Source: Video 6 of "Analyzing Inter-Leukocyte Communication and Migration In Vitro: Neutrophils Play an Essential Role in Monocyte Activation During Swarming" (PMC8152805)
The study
The authors examine how different types of leukocyte communicate and migrate during inflammation, mostly with human blood cells on patterned bioparticle targets, and compare this with imaging in the skin of living mice.

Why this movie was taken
It is the in vivo recording in mice with no depleting antibody. Two-photon imaging of the ear dermis of an anaesthetised DsRed+/- Cx3cr1gfp/gfp Tyrc-2J/c-2J (albino) mouse. The ear was pressed briefly about three hours before preparation for imaging, to bring neutrophils from the blood into the dermis. A laser then damaged a spot about 25-35 µm wide, and imaging began immediately afterwards. Green: Cx3cr1-GFP macrophages/monocytes. Red: DsRed in stroma and neutrophils; the neutrophils are the small red cells. The injury is at the image centre and shows green autofluorescence. Single panel; stacks every 30 s; the printed clock (h:min:s) runs from 0:00:00 to 1:36:30. No scale bar is visible in the first or last frame.

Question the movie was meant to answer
How do neutrophils and Cx3cr1-GFP macrophages/monocytes each behave around a small tissue injury over time, and do they differ?

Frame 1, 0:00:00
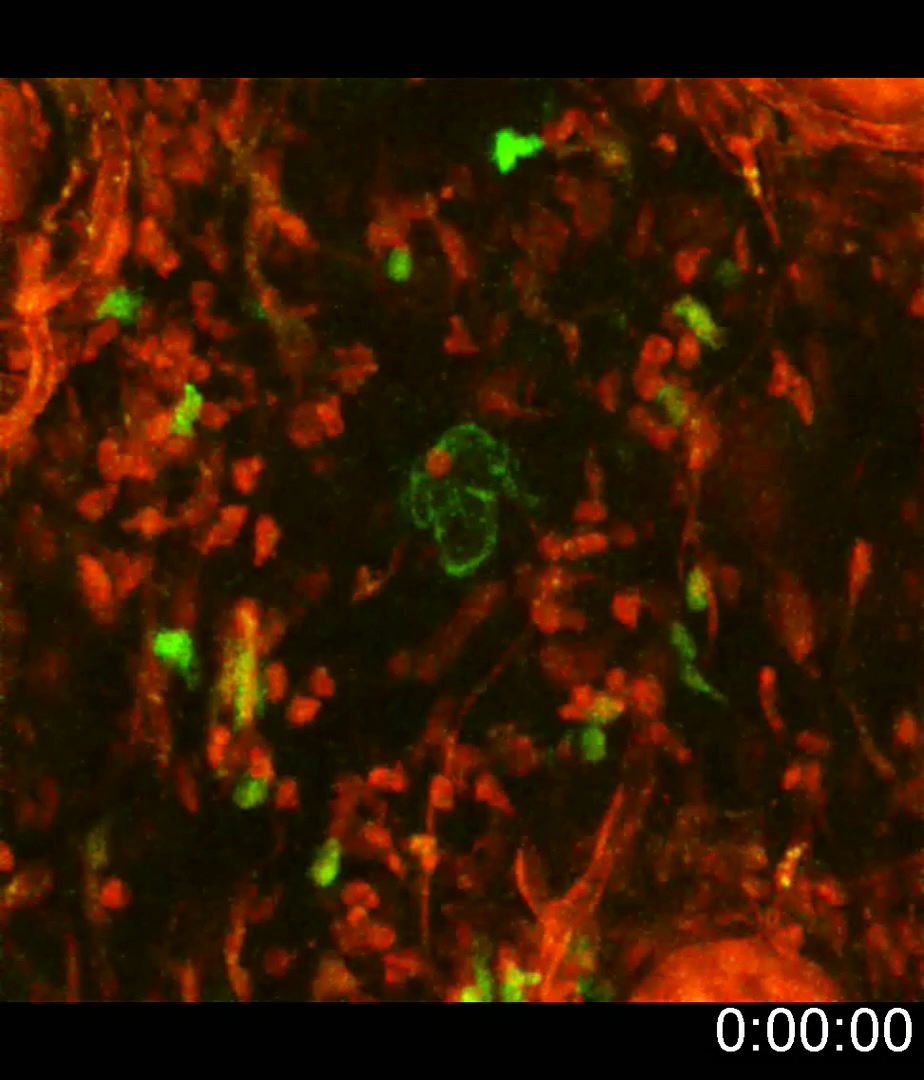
The ear dermis has just received a focal wound and its leukocytes have not yet visibly reorganised around it. The laser has left an autofluorescent, looped rim of damaged tissue, so this signal does not mark a GFP cell. Small, compact DsRed neutrophils are already scattered and clustered through the surrounding dermis, which fits recruitment from blood by the earlier ear pressing, although some may still be inside vessels. One round DsRed cell, probably a neutrophil, lies at the rim, possibly there by chance. The Cx3cr1-GFP macrophages/monocytes are fewer, some rounded and others irregular or elongated, and none touches the wound. DsRed also fills the stroma, including fibre-like or vessel-like strands and large rounded structures that are probably hair follicles or glands.

In other work, dying cells release cues such as ATP and formyl peptides; neutrophils crawl toward them and release LTB4, which relays the signal outward and can build a swarm. Resident macrophages can extend processes over very small lesions and hide them from neutrophils. With neutrophils undepleted and already close by, the recording tests whether they converge, whether the GFP cells join, precede or ignore them, and whether gathering stops. This single frame gives the starting distribution, not any direction of movement.

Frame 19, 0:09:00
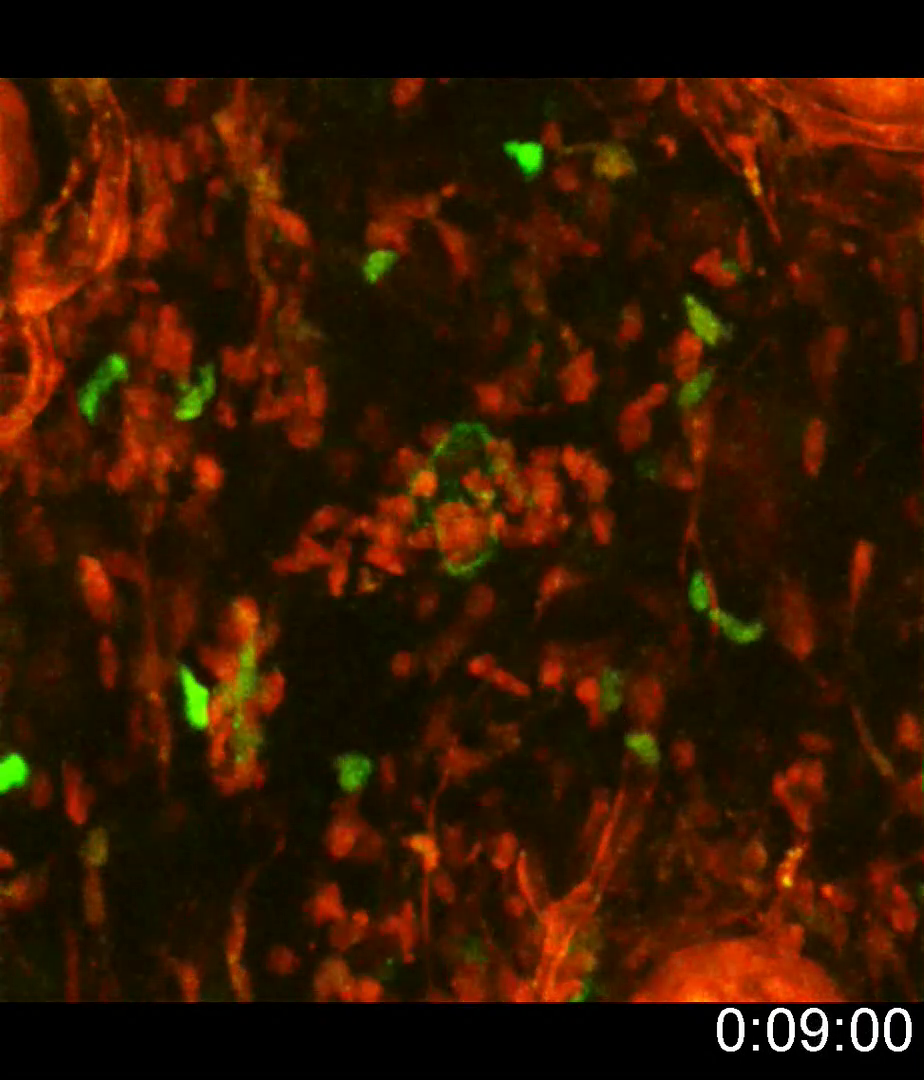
The neutrophils have begun to swarm. A few DsRed cells entered the damaged area by about 3 to 4.5 min, and by 6 min a small clump sat in the lower loop of the lesion. Between 6 and 9 min many more arrived, mainly in streams from two opposite sides, several of them elongated and pointing at the wound, while parts of the nearby dermis emptied. Neutrophils already in the tissue probably supplied most of this wave.

A few early arrivals followed by a rush fits the known relay, in which the first cells sense damage cues and then release LTB4 to recruit others. Differing travel distances under one spreading damage cue could look similar, and no mediator is imaged here.

The Cx3cr1-GFP cells behave differently: they change shape and some shift position, but in mixed directions, and none has reached the wound. They show no sign of cloaking it, so a difference between the two cell types is already visible.

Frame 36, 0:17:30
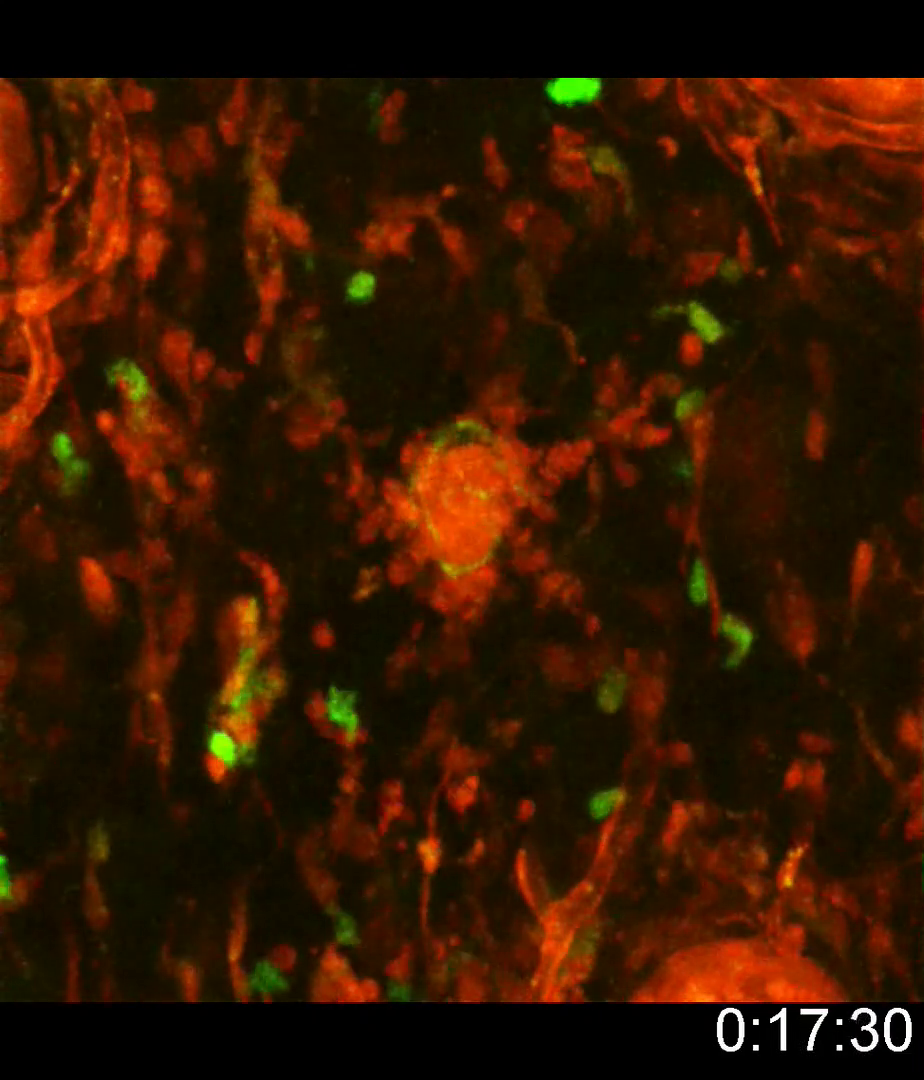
The swarm is changing from arriving streams into one compact aggregate. By about 12 min most neutrophils in the side streams had closed in on the lesion. The clump then grew from the lower loop upward, filling nearly the whole damaged area by 17:30. Cells in the core are now packed too tightly to tell apart, while those in the surrounding collar remain distinct.

Recruitment continues: after the first streams, DsRed cells also approach from below and along a line from the upper right, and an elongated one extends from the cell cluster at lower left. Continued recruitment after the lesion's core is occupied fits LTB4 and chemokine relay by clustered neutrophils, though lingering damage cues could also draw them. Tight packing probably involves integrin adhesion, and may help seal off the debris.

The Cx3cr1-GFP cells are motile but still not converging. One below the lesion elongated and moved somewhat closer, with neutrophils beside it, while others moved away, and none joined the swarm.

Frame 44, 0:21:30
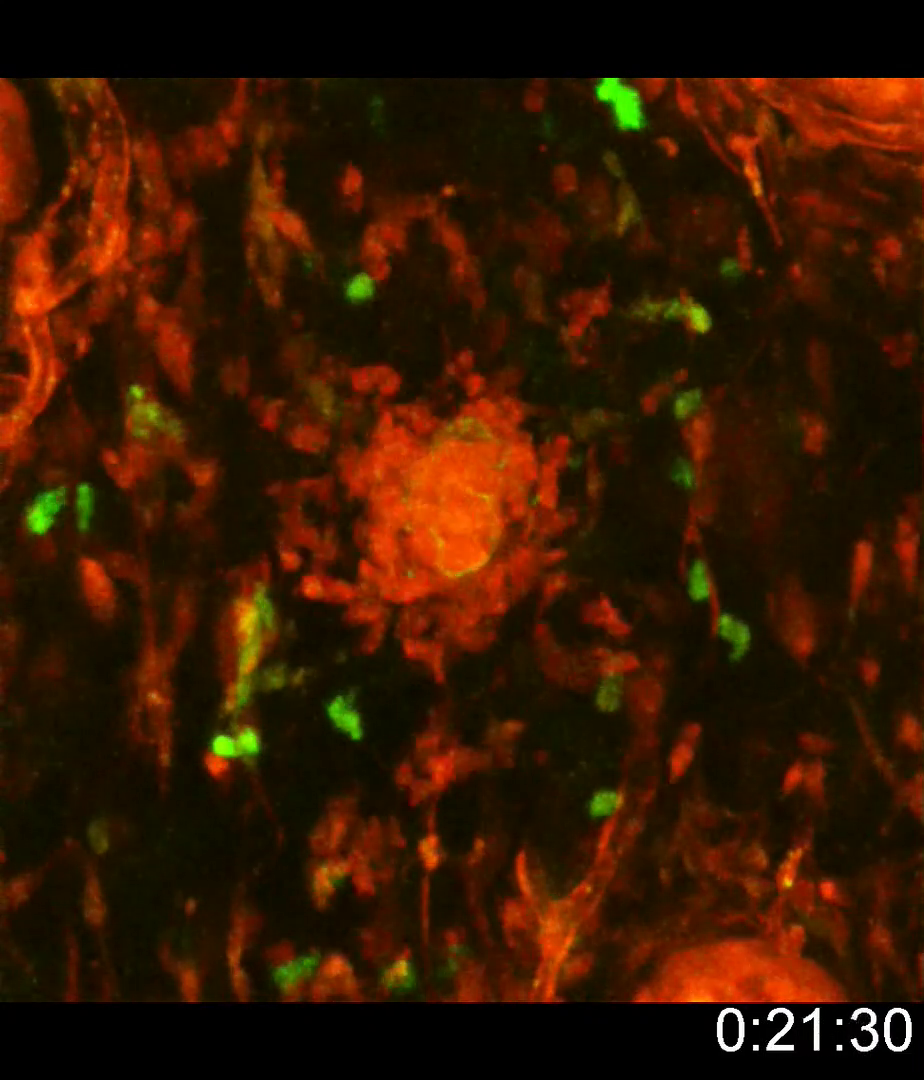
The swarm is now growing outward: the damaged core is full, so arriving neutrophils pile up around it. Their loose collar has become a thick, crowded mantle well outside the autofluorescent rim, deepest toward the lower left. From about 18 to 20 min, neutrophils crossed separately from the lower-left cluster, while the chain on the upper-right side collapsed into the swarm. Growth on several sides suggests the aggregate itself now attracts cells, probably through LTB4 and chemokines such as CXCL2. Persistent damage cues, with latecomers blocked by a full core, could produce the same mantle.

Below the wound, neutrophils gather in a few small clumps, either groups in transit or minor secondary clusters.

The Cx3cr1-GFP cells are largely left behind: neutrophils departed from beside the cell at lower left, which stayed near its place. A neighbouring elongated GFP cell or group shows a faint extension toward the wound side, but no GFP cell has clearly entered the swarm.

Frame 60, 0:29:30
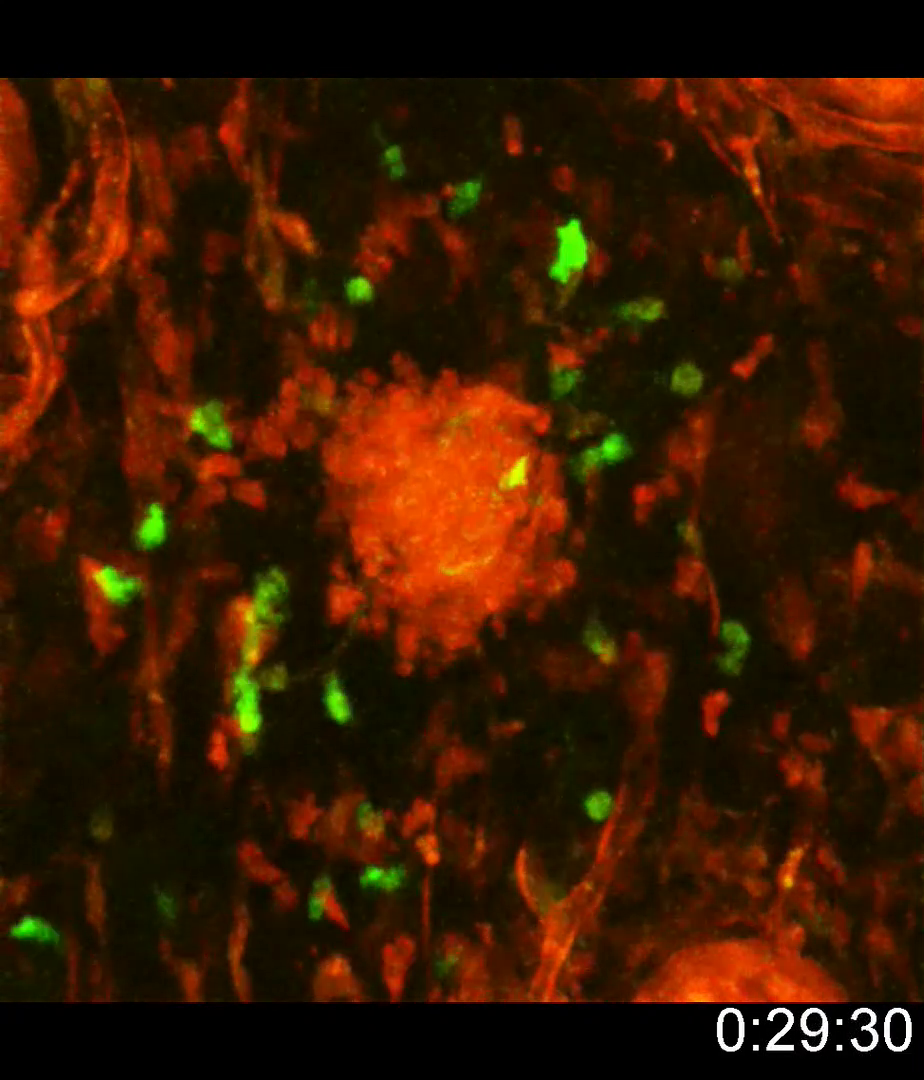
The neutrophil swarm packs, pauses and then grows again, and Cx3cr1-GFP cells are now starting to converge. Between about 22 and 25:30 the loose mantle condenses with little gain in area. Growth then resumes, so that by 29:30 the mass covers roughly half as much area again as at 21:30. It enlarges most on the left, and single cells still stud its edge. Recruitment therefore comes in pulses, as would happen if successive groups of neutrophils respond from different distances, or if newly clustered cells release another burst of attractant. Much of the lower clump has thinned, yet moving neutrophils remain plentiful near the swarm, so local supply is not yet limiting.

Several GFP cells now move inward from different sides: a bright one advances steadily from above, others from the left and below, and one nears the swarm's upper right edge. Others barely move, so the response is partial. This lag is consistent with monocytes following chemokines or other signals from the swarm, but slower sensing of the original damage cues would look similar.

A bright elongated body appears within the lesion at about 23 min and shifts toward the right rim. It may be a GFP cell arriving from another depth, or autofluorescent debris carried by neutrophils; no entry through the mantle is visible.

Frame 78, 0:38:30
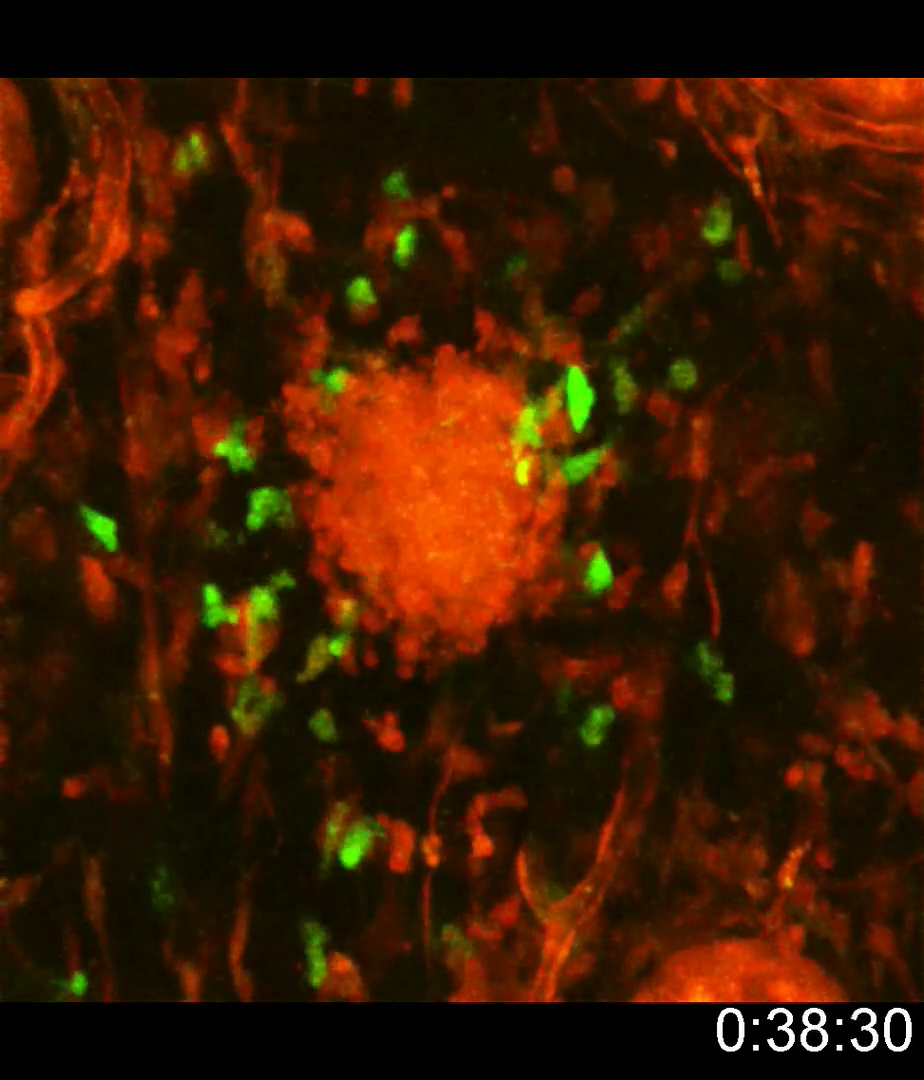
The Cx3cr1-GFP cells are now gathering around the swarm from several sides, while the neutrophil mass is still enlarging, by about a quarter in projected area since 29:30. The bright GFP cell from above advances steadily to the upper right edge. There, another GFP cell comes to overlap the mantle beside the bright body, which stays near the right rim. One cell slides down the right flank, others close in from the left and below, and a small one emerges in the upper left margin. Most stop at or just outside the border, perhaps because packed neutrophils block entry or because their attractant peaks there. Overlap in the projection does not prove infiltration. A round cell above the swarm barely moves, so responsiveness still varies.

The neutrophils extend the mass mainly to the upper left by absorbing nearby cells, and the autofluorescent arcs fade from view, probably buried or displaced. Growth is only moderately slower than in the preceding minutes, so neutrophil recruitment and GFP-cell arrival overlap in time; the first GFP cells at the border have not stopped it. In other work, macrophages and monocytes later clear swarm debris, but no uptake is visible here.

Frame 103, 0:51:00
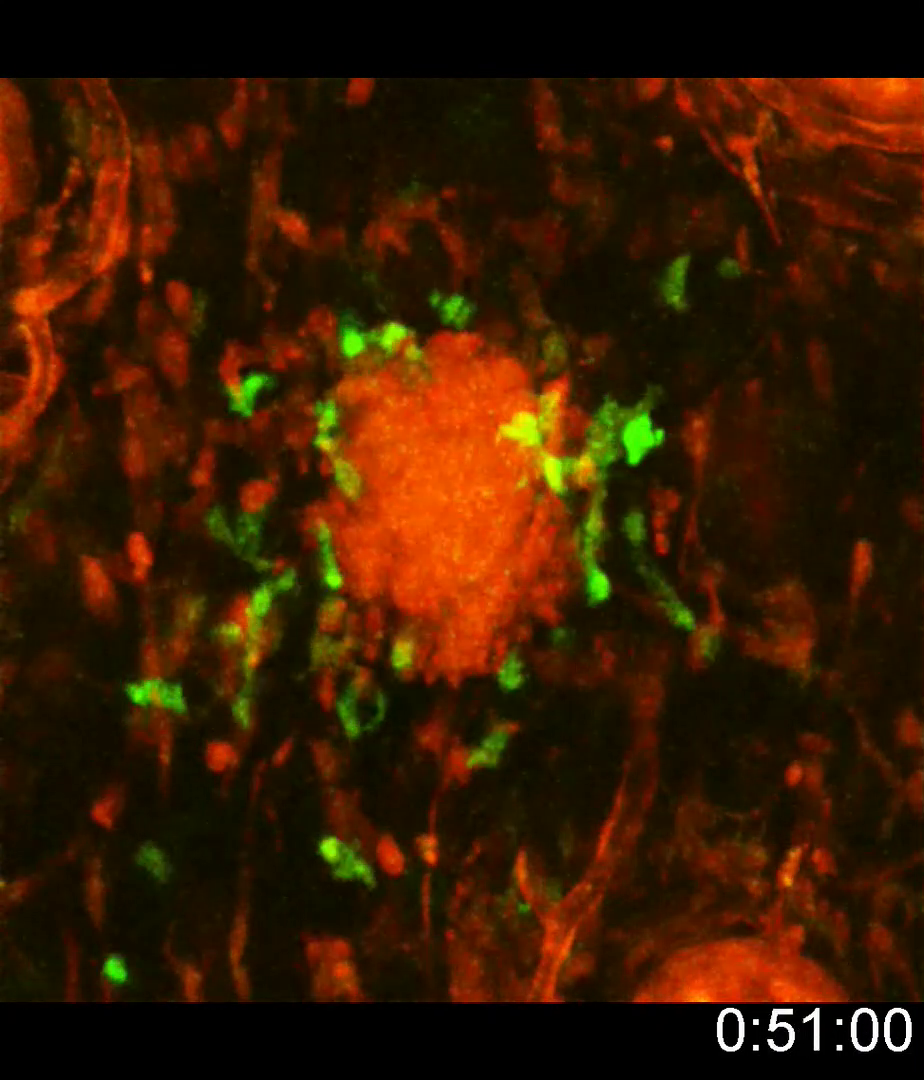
The Cx3cr1-GFP cells are now forming a discontinuous cuff around the swarm, while the neutrophil mass has almost stopped growing and is changing shape. GFP cells from above reach the upper edge by about 45 to 49 min, others line the left margin, and a few come up from below. On the right flank several stretch into long shapes along the border, as if crawling over the packed neutrophils. Around the upper right margin GFP signal overlaps the mass more broadly; the bright body is no longer separable from the GFP cells gathered there, and a few may be penetrating or lying over the mass. The bright leader slides down the right edge until about 45 min, moves outward, then climbs back to hover outside the upper right.

Below the swarm, two GFP cells travel inward at about 45 to 48 min in contact with a DsRed neutrophil. One reaches the border; the other curls into an open ring by 51:00. The ring surrounds a dark space, not a neutrophil, so it shows probing or wrapping behaviour rather than proven engulfment.

The mass has gained only about a tenth in area since 38:30: it lengthens above and below while its left border pulls inward, leaving separate neutrophils outside a GFP-lined edge. Compaction, neutrophil departure or a waning attractant could explain this. The timing would fit GFP cells limiting further recruitment, but a shrinking local supply would look the same.

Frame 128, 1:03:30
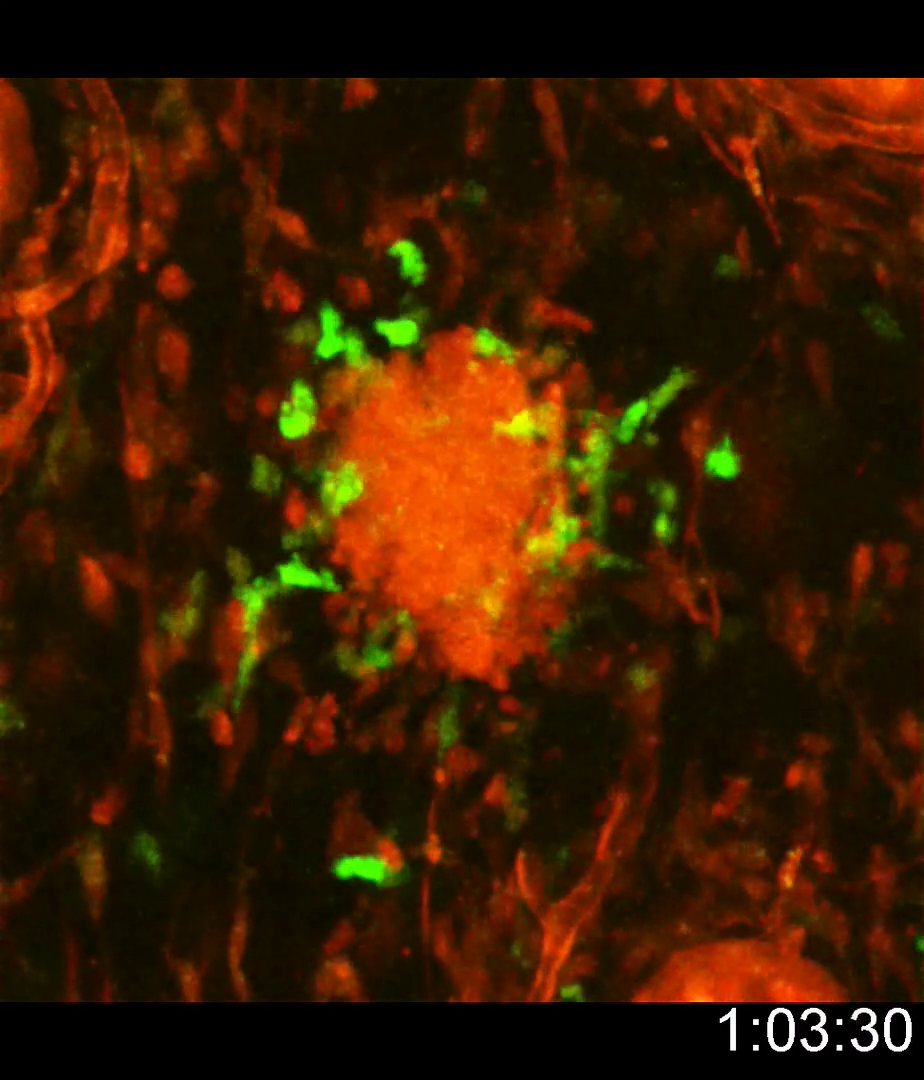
The swarm has reached a plateau: neutrophils hold a dense core of nearly constant size but no longer stream in, while the Cx3cr1-GFP cells keep reshuffling along its border. The mass keeps its lower left border and tapers to a tip below. Loose neutrophils persist close by, particularly below, but move little and make no collective rush inward. Farther out the dermis is largely drained, with roughly a third of its starting loose DsRed signal left (slight bleaching exaggerates the fall). Recruitment has therefore probably ended for two reasons: few distant neutrophils remain to respond, and those still nearby no longer do, whether because the attractant has weakened or is blocked or because they have become less responsive.

GFP cells still arrive: one from the lower left climbs steadily and by 1:03:30 points a process at the border, while others settle on the left margin from about 55 min. The former leader instead drifts away to the right, and another moves off above, so the cuff is dynamic rather than a sealed barrier. On the right, one GFP cell slides down within the margin, and from 59:30 a faint GFP signal overlaps the lower mass; both could be infiltrating or lying over it. GFP signal at the upper right margin, where cells gathered around the earlier bright body, barely moves, and uptake of neutrophils remains undemonstrated.

